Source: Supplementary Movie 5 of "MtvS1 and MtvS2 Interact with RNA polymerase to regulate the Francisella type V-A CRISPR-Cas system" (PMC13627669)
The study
The authors use fluorescence microscopy, genetics and biochemistry to ask how the native CRISPR-Cas systems of the bacterium Francisella novicida U112 are regulated, including whether growth phase and cell density matter.

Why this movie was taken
It tests the effect of spent medium on live cells. Exponentially growing bacteria of the parental strain, carrying Cas12 tagged with mCherry2 at its own chromosomal locus, were loaded into a microfluidic plate at 37 °C. Fresh BHI medium flowed for 1 h, then filtered spent overnight medium from the parental strain for 4 h, then fresh BHI for 3 h. Each frame merges phase contrast (grey) with the red fluorescence channel (magenta, reporting Cas12-mCherry2). Three example fields, numbered 1 to 3 in the label, appear to play one after another, each with a clock from 0 to 480 min; the label also names the medium. One image every 5 min; field 13 x 13 µm; scale bar 1 µm. The large dark object with a bright halo is not identified.

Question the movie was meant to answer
Do the cells or their Cas12-mCherry2 signal change when the medium is switched, and if so how and when?

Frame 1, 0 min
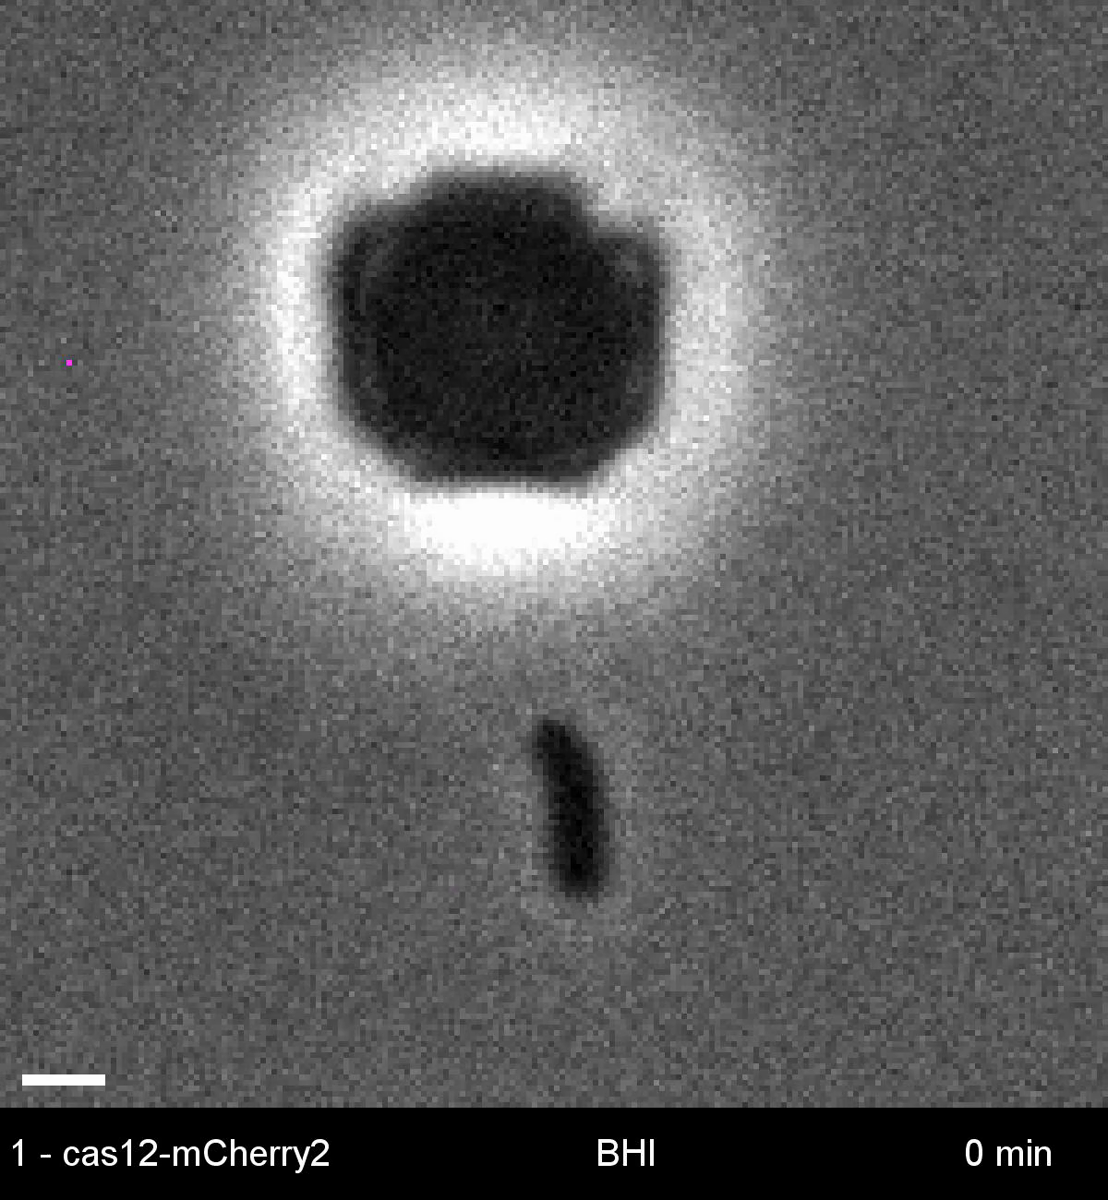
A single *Francisella novicida* cell begins in fresh BHI, and its Cas12 is below what this display can show. The rod is about 2 µm long and slightly bent, with no clear constriction, so it may be a cell well into its growth cycle, though one frame cannot show whether it is growing. It appears dark only by phase contrast, with no Cas12-mCherry2 signal inside it; the lone bright pixel outside the cell is probably detector noise.

From other work, Cas12a in this species processes its own CRISPR RNAs and uses them to find and cut matching DNA, such as that of phages or plasmids. Because the tag sits at the native locus, fluorescence should follow how much Cas12 the cell makes, minus dilution by growth and any degradation. mCherry2 must mature before it glows, so the signal will lag behind expression.

The experiment asks whether conditions left behind by a dense culture are enough to change Cas12 in sparse cells. Spent medium contains released products but is also nutrient-depleted and chemically altered, so a response would not by itself prove cell-density signalling. The return to BHI tests reversibility. The large object is far bigger than the bacterium and may be a support in the chamber.

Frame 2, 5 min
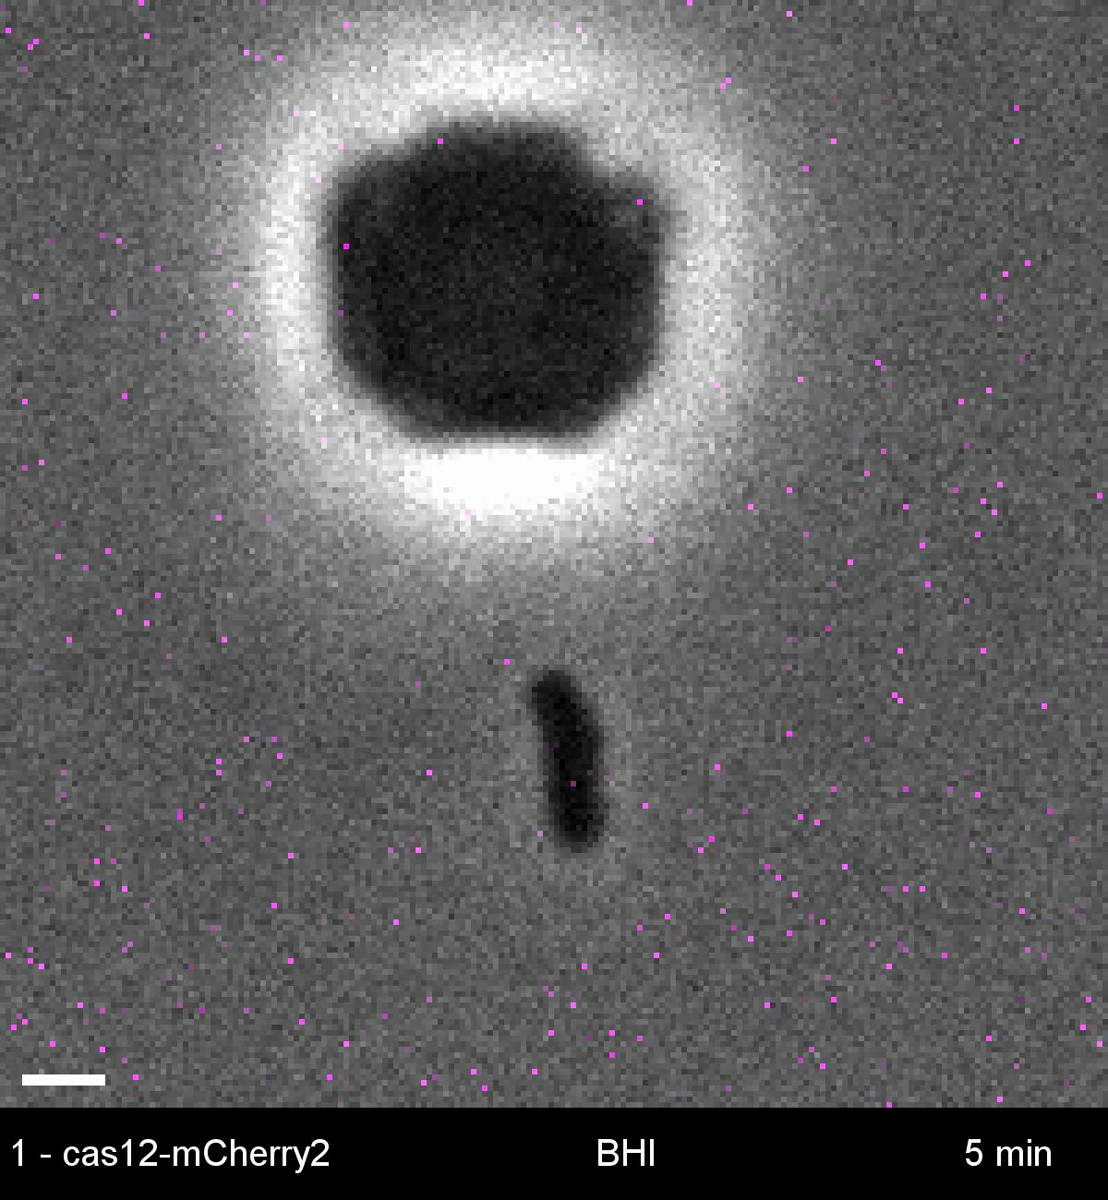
The bacterium has not measurably changed after 5 min in fresh BHI: it is still a single, slightly bent rod just over 2 µm long with no clear constriction. That does not mean it has stopped growing. If it doubles in about an hour (a guess for rich medium at 37 °C), it would lengthen by only about 0.1 µm in this time, close to the limit of what these pixels can resolve. The cell and the large object shifted together by the same amount, so this is stage drift and not motility.

Cas12-mCherry2 remains undetectable above background. The new red-channel specks are single pixels spread over the medium and the object as well as the cell, so they are noise or a shift in background level, not Cas12 made or released by the bacterium. Any Cas12 present in fresh medium is therefore below this display's threshold, which sets the baseline for the switch to spent medium at 60 min.

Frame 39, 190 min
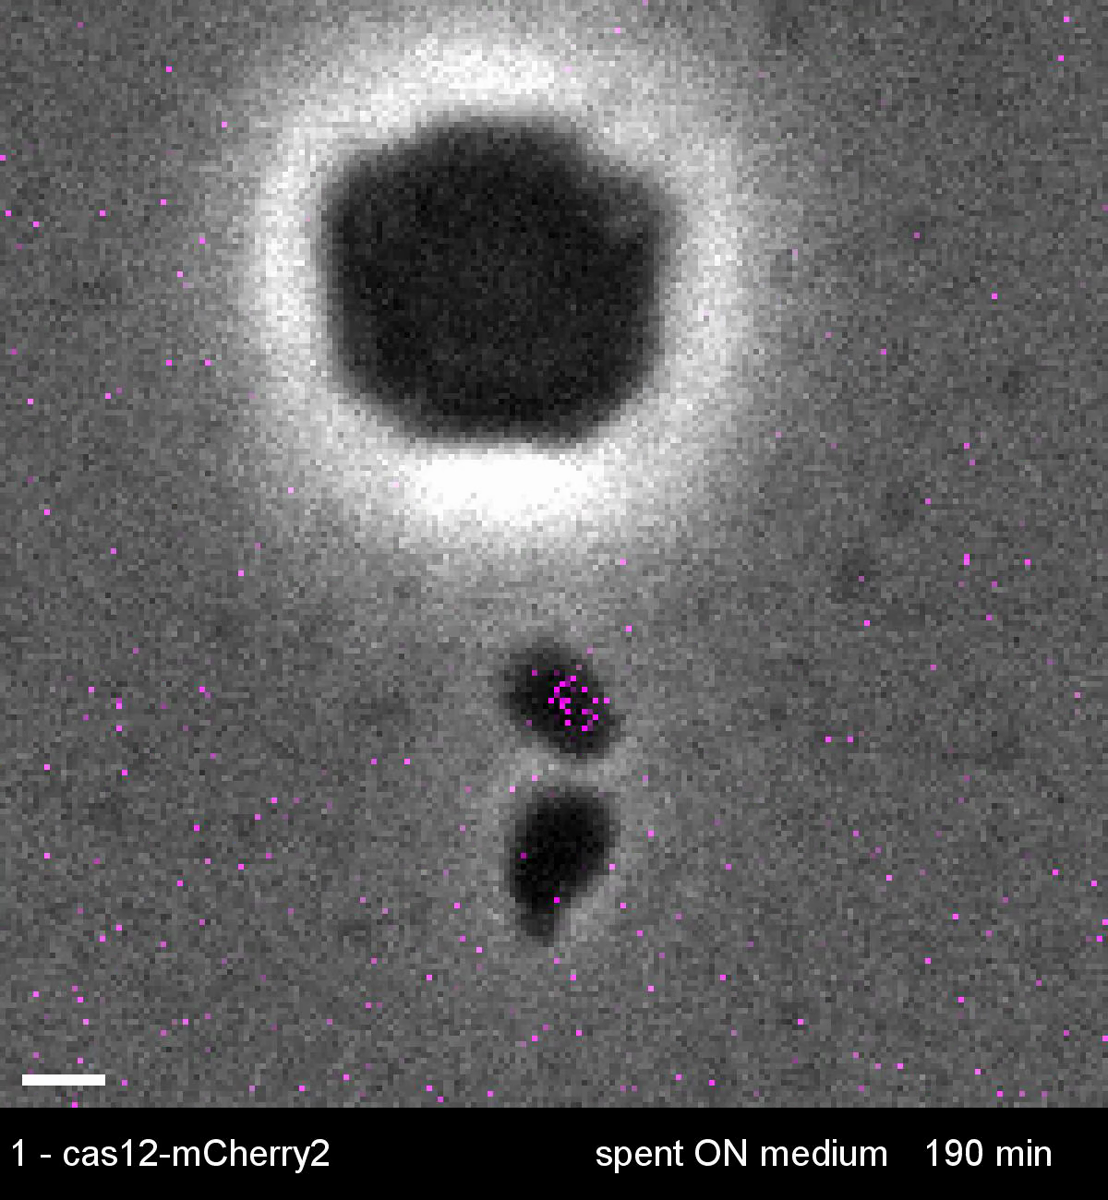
In spent medium the two sister cells slow down, stop growing and lose their rod shape, and one of them begins to accumulate Cas12. In fresh BHI the parent is constricting by 20 min, and total cell area nearly doubles by 65 min, a doubling time of about 70 min. Each daughter is then about 2 µm long. After the switch, area rises only about another 13% by 100 min and then slowly falls, so growth fades here and does not stop at once. From about 130 min both cells shorten and widen, and by 190 min both are ovoid and about 1 µm wide, the lower tapering at one end. They remain phase-dark, so they have not obviously lysed. Probably nutrient limitation or stress halts elongation, and altered wall remodelling or osmotic balance rounds the cells.

Cas12-mCherry2 clusters in the upper cell from about 140 min and is denser at 160–190 min, while background specks become sparser. This probably reflects increased synthesis, though protein retained without growth dilution, or stress autofluorescence, could contribute. The sister remains below threshold, so the response is uneven even between siblings in the same medium.

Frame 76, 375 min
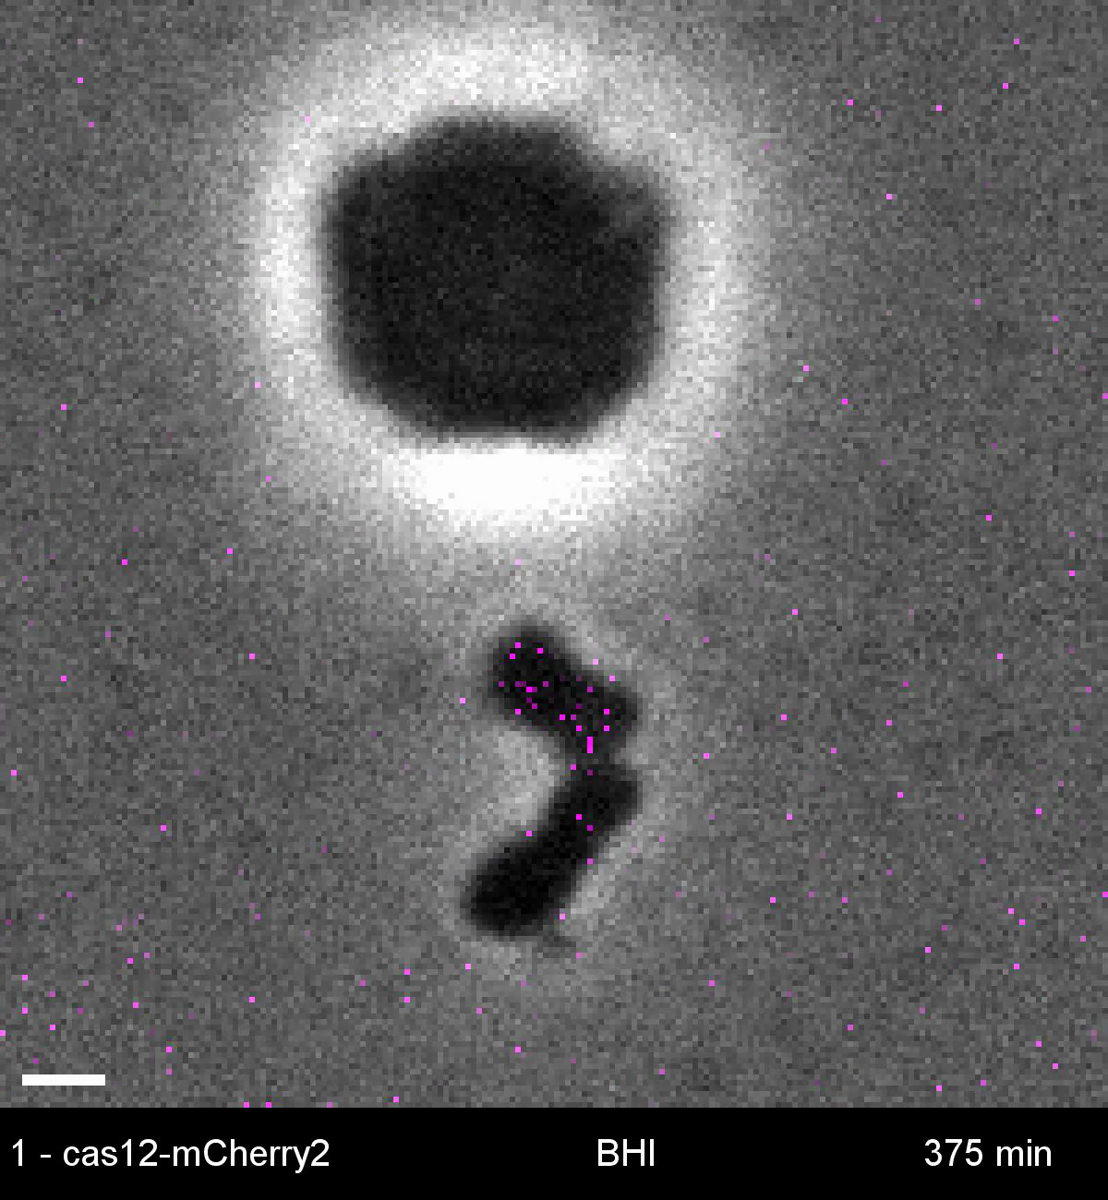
Both cells survive the spent medium and resume growth after fresh BHI returns at 300 min, so the arrest was reversible. In spent medium they keep rounding, and by 280 min they are nearly spherical, the lower one's tapered end reduced to a thin stub. Regrowth starts within about 20 min of the return: both cells are some 15% larger in area by 320 min, the lower is clearly elongating by 325–330 min and the upper by 345 min. By 375 min both are bent rods, about 2 µm and over 2.5 µm long. The lower cell grows along a new axis and leaves the stub at its side, so the stub is probably inert envelope. Restored nutrients probably restart wall synthesis and rebuild the rod.

Cas12-mCherry2 in the upper cell climbs slowly from 190 to 300 min. It does not drop when BHI returns: the cluster stays dense until about 345 min, then becomes sparser along the rod as the cell enlarges, while the signal summed over the cell changes little. This fits stable, late-maturing protein being diluted by growth, with no need for rapid degradation. The sister stays near threshold, so recovery does not require high Cas12.

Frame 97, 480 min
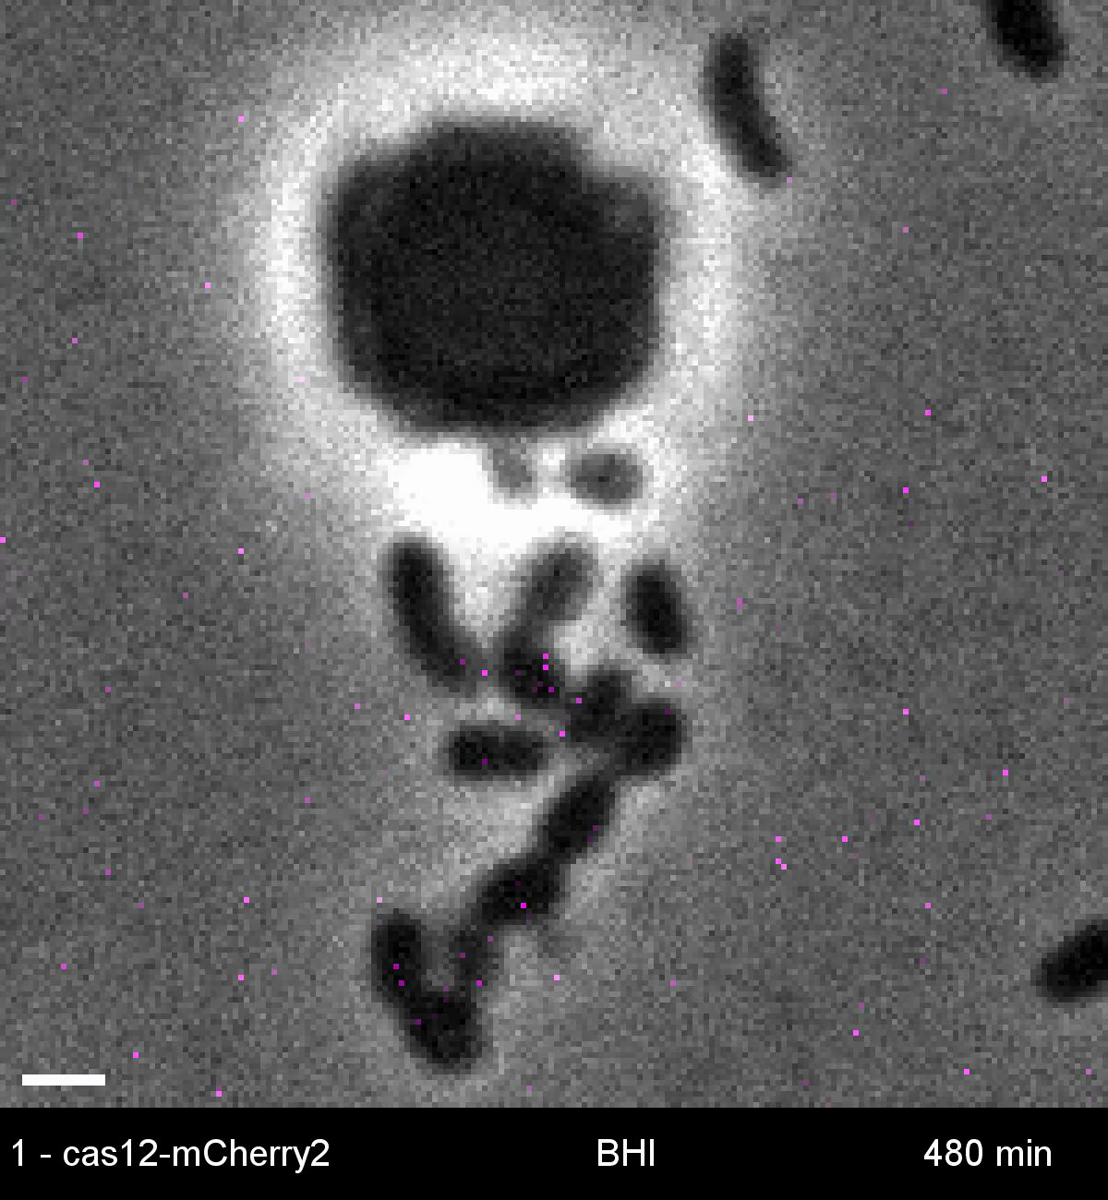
Back in fresh BHI, the survivors now divide repeatedly, and Cas12 per cell falls towards its starting level. By 410 min both bent rods have split, and by 480 min they have become a cluster of about a dozen. Successive divisions narrow the descendants from about 1 µm to roughly 0.6–0.7 µm, so new wall growth is restoring the rod. The exact yield is uncertain because cells overlap and some are out of focus; one blurred segment at the cluster's edge is gone in the last frame, probably a daughter leaving with the flow. Cells also appear away from the cluster after 430 min, probably carried in. The old stub is still faintly visible beside the chain, without growing, supporting inert envelope.

Cas12-mCherry2 stays clustered in one upper descendant at 410 min, then appears as scattered pixels in several cells up to 460 min. Summed over the lineage, the signal holds roughly steady until about 450 min while cell area more than doubles from its level in early BHI, so partitioning of existing protein with little net synthesis or loss explains most of the decline. By 480 min most cells are near background, where the display threshold hides what remains. The Cas12 rise thus looks reversible, but it traces mainly to one founding cell.

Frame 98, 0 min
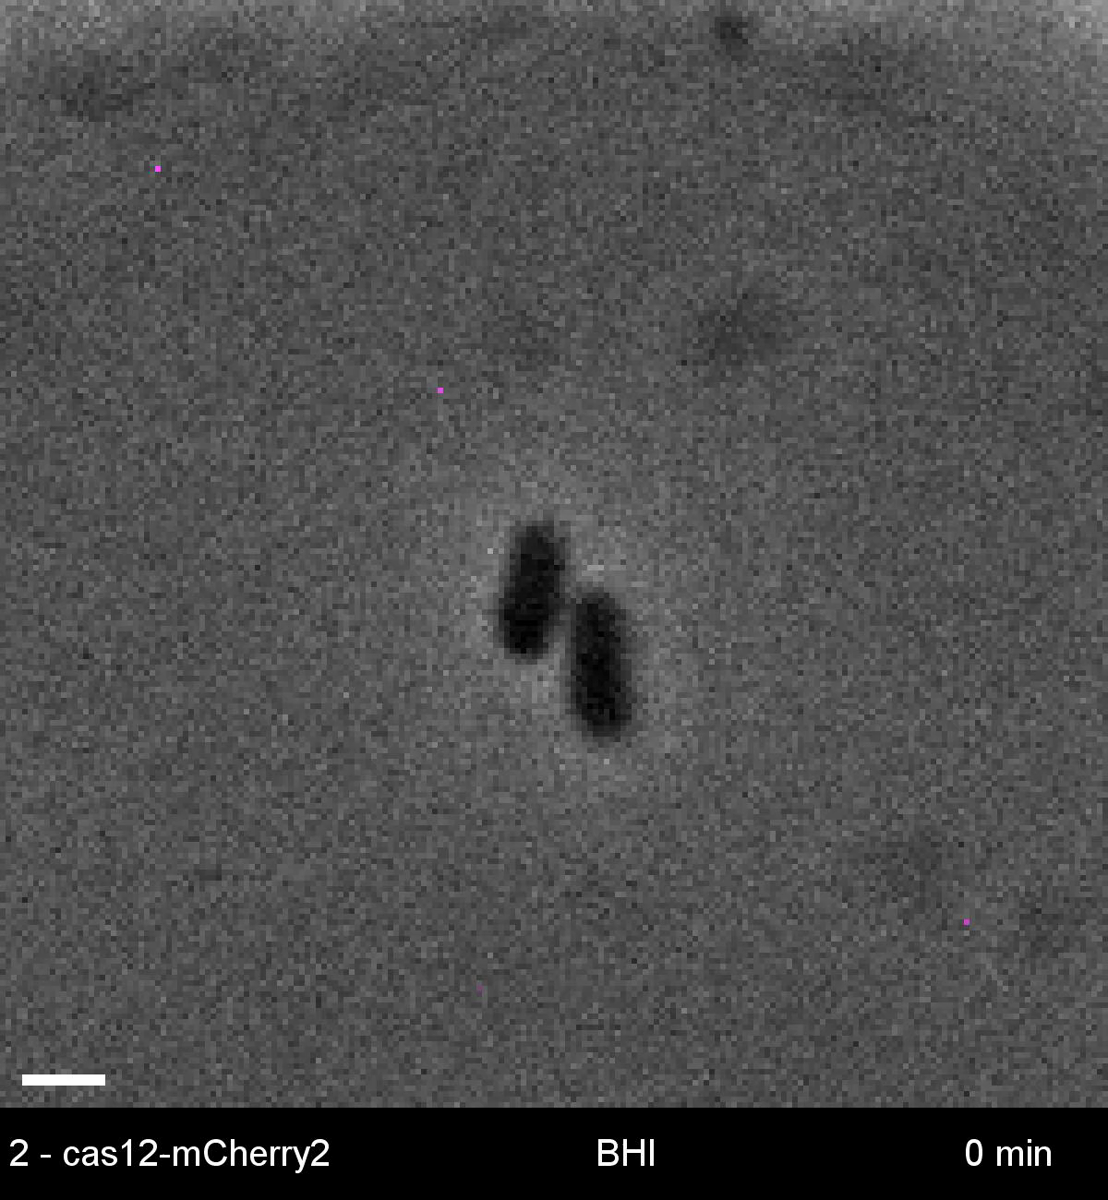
The movie now moves to a second field at the start of the experiment, so the drop from a dense cluster to two cells is not cell loss. This pair begins much as the first founder did: compact rods in fresh BHI with no detectable Cas12. The two are about 1.7 and 1.9 µm long and 0.7–0.8 µm wide, touching at an offset along their sides with no clear constriction. They may be recent sisters that slid past each other after dividing, but chance contact during loading is equally possible. One frame cannot show growth.

The few Cas12-mCherry2-channel pixels lie outside both rods, so low Cas12 in fresh medium is now seen in a second field. Background specks are far fewer here than at 480 min in field 1, so the scattered late pixels there may be partly raised background and not only residual Cas12. This pair can test whether neighbours again respond unequally to spent medium.

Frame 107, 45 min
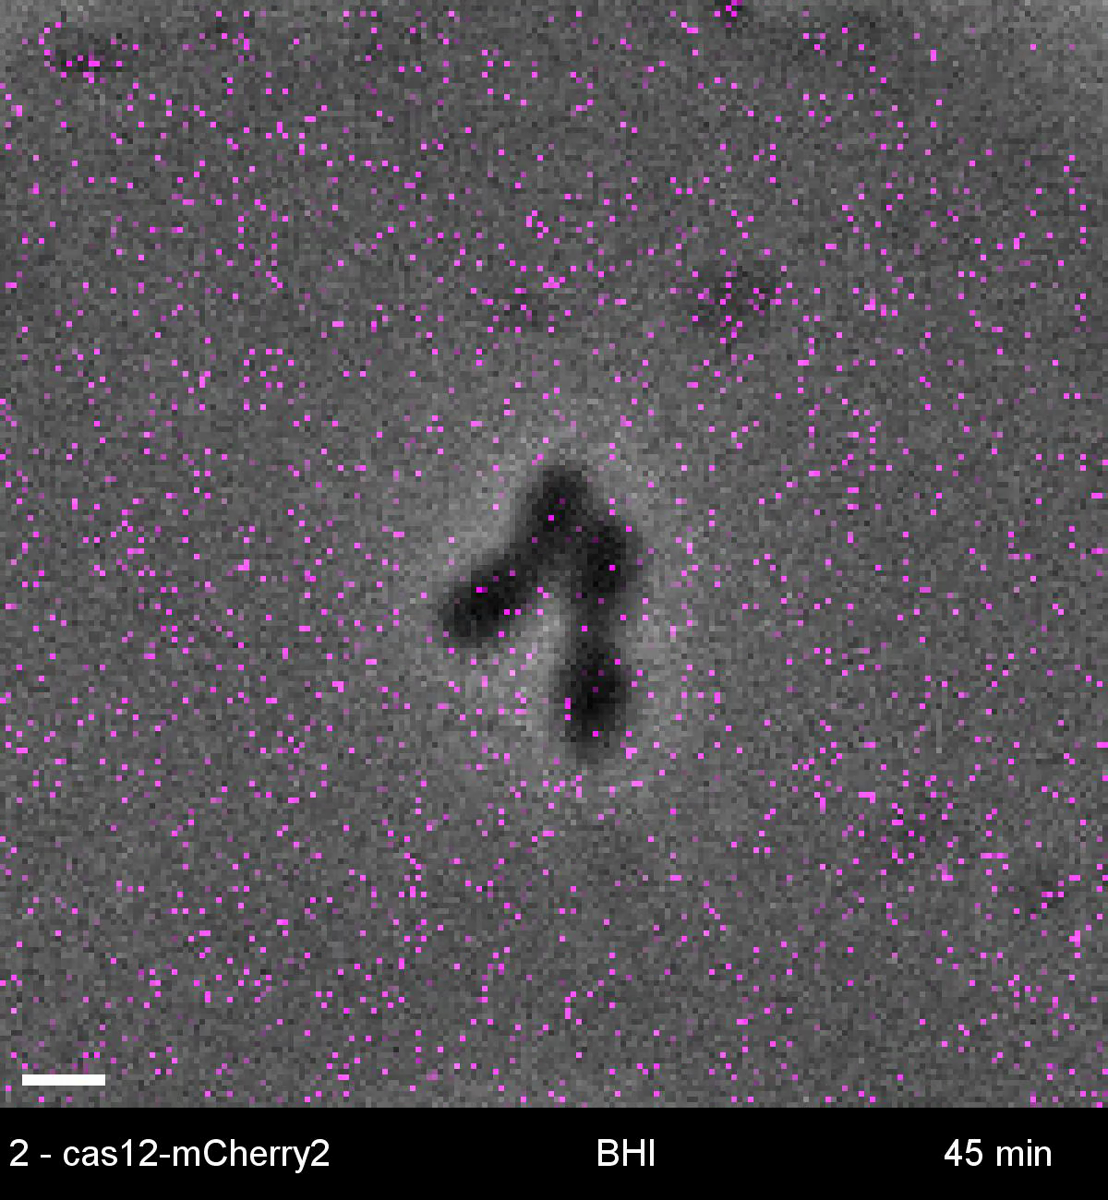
Both rods are growing and dividing in fresh BHI, so this pair enters the medium switch actively cycling, with no sign of Cas12 accumulation. The right-hand cell constricts by 25 min and has formed two short, plump daughters still touching end to end by 30–35 min. Its neighbour keeps lengthening, then kinks near mid-cell at 35 min and by 45 min is narrowed there. It is probably finishing septation, with its halves pivoting about the new poles. The two lineages lengthen from about 1.7 and 1.9 µm to roughly 2.5 and 3 µm, a doubling time of a little over an hour, with slight defocus adding error. Their offset timing is ordinary for unsynchronised cells and cannot show whether they were sisters.

Red-channel specks jump by 15 min and then thin somewhat, but they are no denser inside the cells than outside, so they are background and not Cas12-mCherry2. This swing strengthens the caution about isolated late pixels in field 1; only clustering within a cell counts as signal.

